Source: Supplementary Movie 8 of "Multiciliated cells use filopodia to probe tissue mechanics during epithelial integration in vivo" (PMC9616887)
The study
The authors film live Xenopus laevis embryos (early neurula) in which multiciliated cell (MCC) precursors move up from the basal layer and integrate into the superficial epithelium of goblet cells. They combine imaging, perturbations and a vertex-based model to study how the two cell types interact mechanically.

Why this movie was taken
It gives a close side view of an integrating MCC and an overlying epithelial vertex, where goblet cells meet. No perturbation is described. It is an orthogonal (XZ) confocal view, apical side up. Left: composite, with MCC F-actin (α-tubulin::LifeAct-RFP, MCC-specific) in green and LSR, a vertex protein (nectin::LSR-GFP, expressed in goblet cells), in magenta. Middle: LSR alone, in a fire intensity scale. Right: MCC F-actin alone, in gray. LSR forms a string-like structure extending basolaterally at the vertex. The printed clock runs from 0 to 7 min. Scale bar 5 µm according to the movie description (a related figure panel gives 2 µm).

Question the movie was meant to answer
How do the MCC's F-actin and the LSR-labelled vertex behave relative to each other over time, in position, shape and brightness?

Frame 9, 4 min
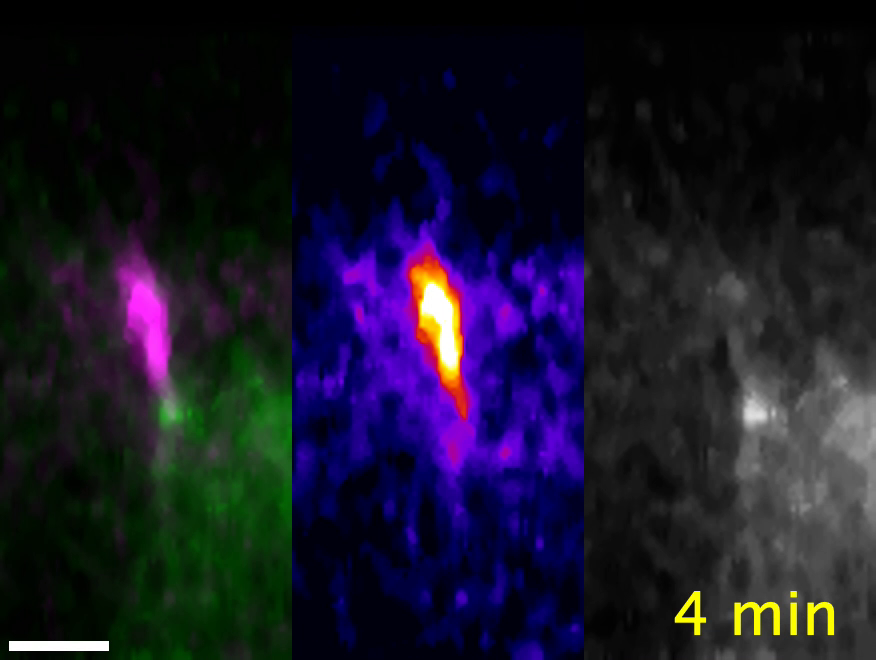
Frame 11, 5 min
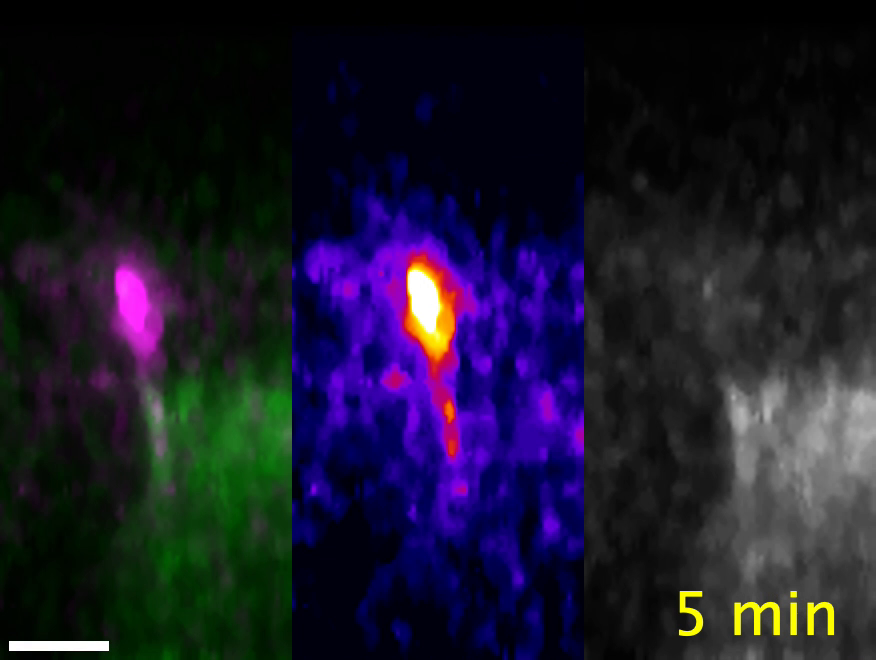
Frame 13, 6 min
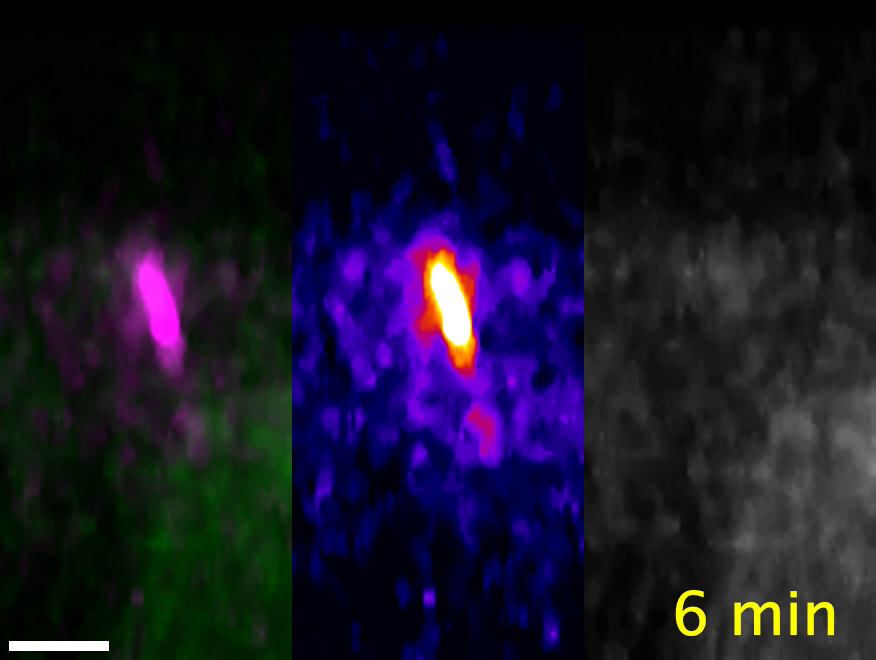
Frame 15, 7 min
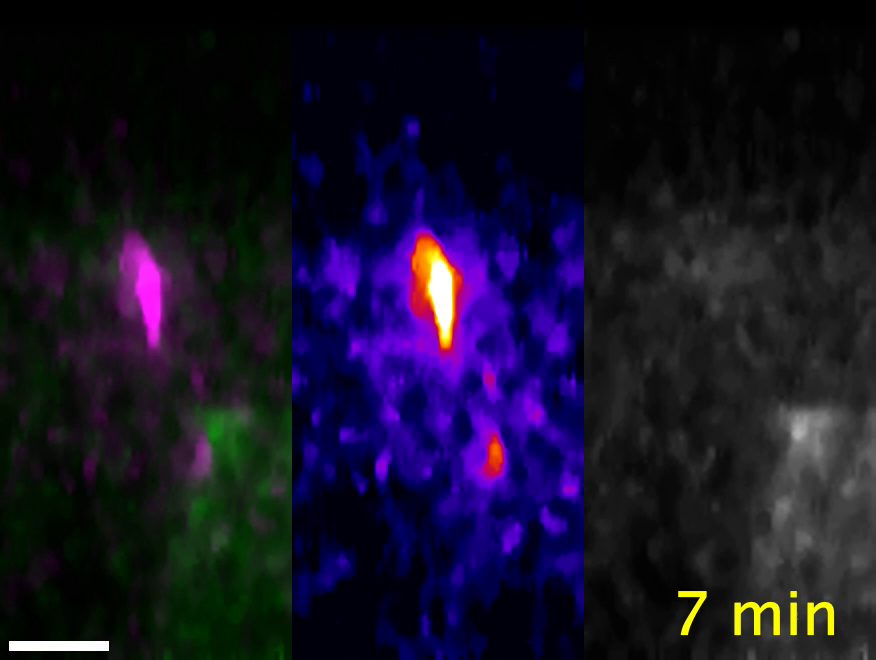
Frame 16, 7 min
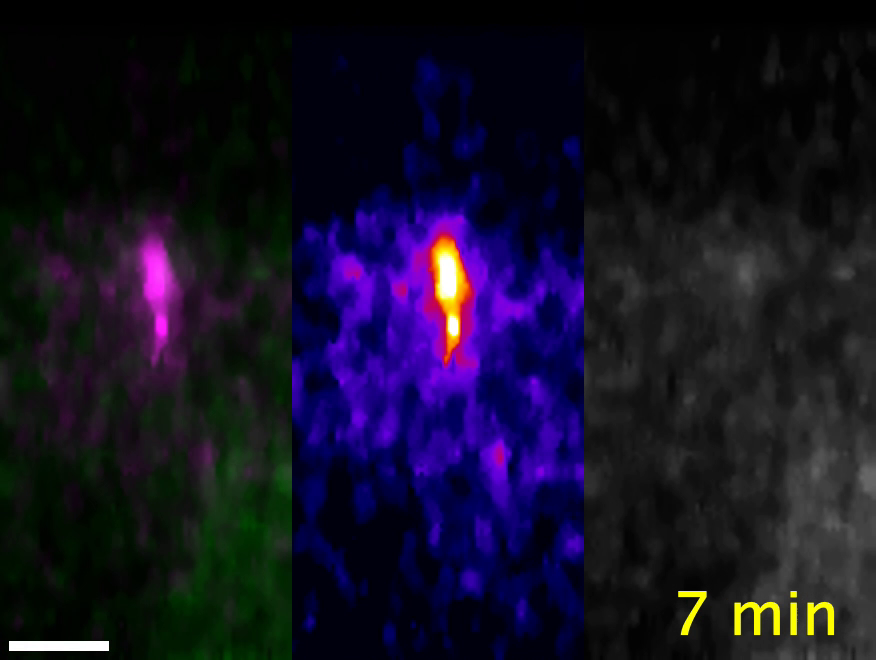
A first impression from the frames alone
An LSR fragment detaches from the goblet-cell vertex and travels sideways with the retreating MCC. Seen: the tether's neck disappears at frame 12 and leaves a separate LSR fragment. The fragment dims, becomes compact and bright again just below the recovered MCC actin corner at frame 15, and fades at frame 16. It keeps nearly the same depth but moves sideways by roughly 2 µm between frames 11 and 16, as the MCC flank does, while the main string ends close to its earlier lateral position. A shift of the whole field therefore explains little of this. Known: epithelial cells can internalise junction proteins together with a neighbour's membrane. Inference: LSR is reported only in goblet cells, so the MCC may carry or engulf goblet-cell membrane, or both may be joined by a surviving adhesion. A goblet-cell membrane fold or vesicle lying beside the MCC would look the same. Identity across the faint frames 13-14 is uncertain.

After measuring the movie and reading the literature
Junction-string tip parts and stays by retreating cell
In one filmed event, after a multiciliated cell lets go of a neighbouring junction it had pulled on, a piece of the junction's protein string appears apart from the string and beside the retreating cell, but this movie cannot show whether it was torn off or taken up.

Two tests that would decide the matter cannot be run here: whether the fragment joins the vertex out of plane, and whether it lies inside the MCC. The repeat test was negative, 0 of 2 informative movies.

Multiciliated cell (MCC) precursors grip the LSR string hanging from goblet-cell vertices and pull on it. In this one event the tip is part of the string at frames 10-11 and a separate object from frame 12 at threshold 70. The gap is partial at frames 12-14, where string and fragment still join at 0.42-0.54 of the fragment's peak, and near-empty only at frame 15 (0.24). An intact string in Movie 7 has necks of 0.41-0.44, so frame 12 alone does not prove a break. The fragment beats all 96 string-free windows at frames 12 and 15 (137 and 132, maximum 99); frames 13-14 are marginal and frame 16 could be noise.

Between the two secure frames the fragment moves 23 px sideways, the MCC flank 27 and the string 4. Across frames 12-16 its correlation with the flank is 0.94 (n=5, permutation p=0.04). It also sinks about 1.2 µm between frames 11 and 16, so the reported constant depth is wrong. The scale is inferred from Fig. 2f.

The simplest reading is that a goblet-derived bead stays at the MCC surface after release, perhaps through the LSR-LSR contact the authors propose. Attachment, scission and uptake are untested. Evidence against a special event: Movie 7's right string stays one object after release; in Movie 13 isolated beads appear with no visible MCC actin, though its label is probably mRNA; and the paper's own 3D rendering shows no clear fragment at 6 min.

The paper reports elongation then retraction on detachment. Its stills and rendering omit the two frames where the fragment is secure; Supp. Fig. 6 adds no fragment. My main-object length follows Fig. 2f only at one of three thresholds (r=0.99; others 0.29, 0.18). At that threshold the fall between 5 and 5.5 min arises because the tip leaves the object: 210 to 151 px without it, 219 with it. For this single event the plotted retraction may thus partly be loss of the tip; the other eight averaged pulls were not tested.

Uptake of claudins with a neighbour's membrane is known in culture (PMC5557494). What would be new is LSR at an embryonic vertex. Volumetric two-colour membrane imaging would decide.

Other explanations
1. Beaded string still attached above and not held by the MCC. FOR: in Movie 13 isolated beads (peaks 144-244) with background green occur in frames 1 and 3-6, meeting the first reader's refuting condition for the break; dim bridge in frames 12-14. AGAINST: frame 15 gap; motion with the flank. About 0.22.
2. Different puncta at frames 12 and 15. FOR: marginal frames 13-14, 66-px jump from 13 to 14, faint spot at (161,451), 76, in frame 9. AGAINST: same offset from the flank. About 0.16.
3. True scission with transfer to or engulfment by the MCC. FOR: motion with the flank; known for other junction proteins. AGAINST: bead at the actin edge, no marker, 0 of 2 repeats. About 0.1.
4. Noise, drift or bleed-through alone. AGAINST: frames 12 and 15 exceed all 96 windows; string moves 4 px while fragment moves 23. About 0.02.

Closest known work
PMC5557494 (opened), nearest outside the source: claudins and occludin enter the neighbouring cell with its membrane in double-membrane vesicles. Same idea; differs in protein, bicellular junction, cell culture and direct proof. Left as new, if true: an LSR-bearing vertex tip accompanying an integrating MCC in an embryo.
PMC9616887 (opened, source): same event, pulling and retraction, no separate tip described.
PMC6750930 (abstract only): macrophage protrusions leave membrane particles behind; opposite direction, no junction.
PMC7404176 (abstract only): tricellulin in epithelial jamming; no transfer mentioned.
PMC12274442 (abstract only): calcium and MCC emergence; no LSR transfer mentioned.
Eight searches of open papers showed no report of LSR leaving a vertex with an intercalating cell.

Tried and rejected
Drift: fragment moves 23 px, string 4, from frame 12 to 15. Noise: rejected for 12 and 15, not for 16. Bleed-through: none in 13-16; not fully excluded earlier. Movie 13 MCC patches as a repeat: rejected, label probably not goblet-specific and beads occur without visible MCC actin. Movie 7 spots at frame 5 (75 and 92): within noise. My earlier wording that the tip is detached from frame 12 was too strong: equal necks occur in Movie 7's intact string. 'LSR only in goblet cells' is wrong for the protein (Supp. Fig. 2e, i) though the nectin tag should be goblet-driven.

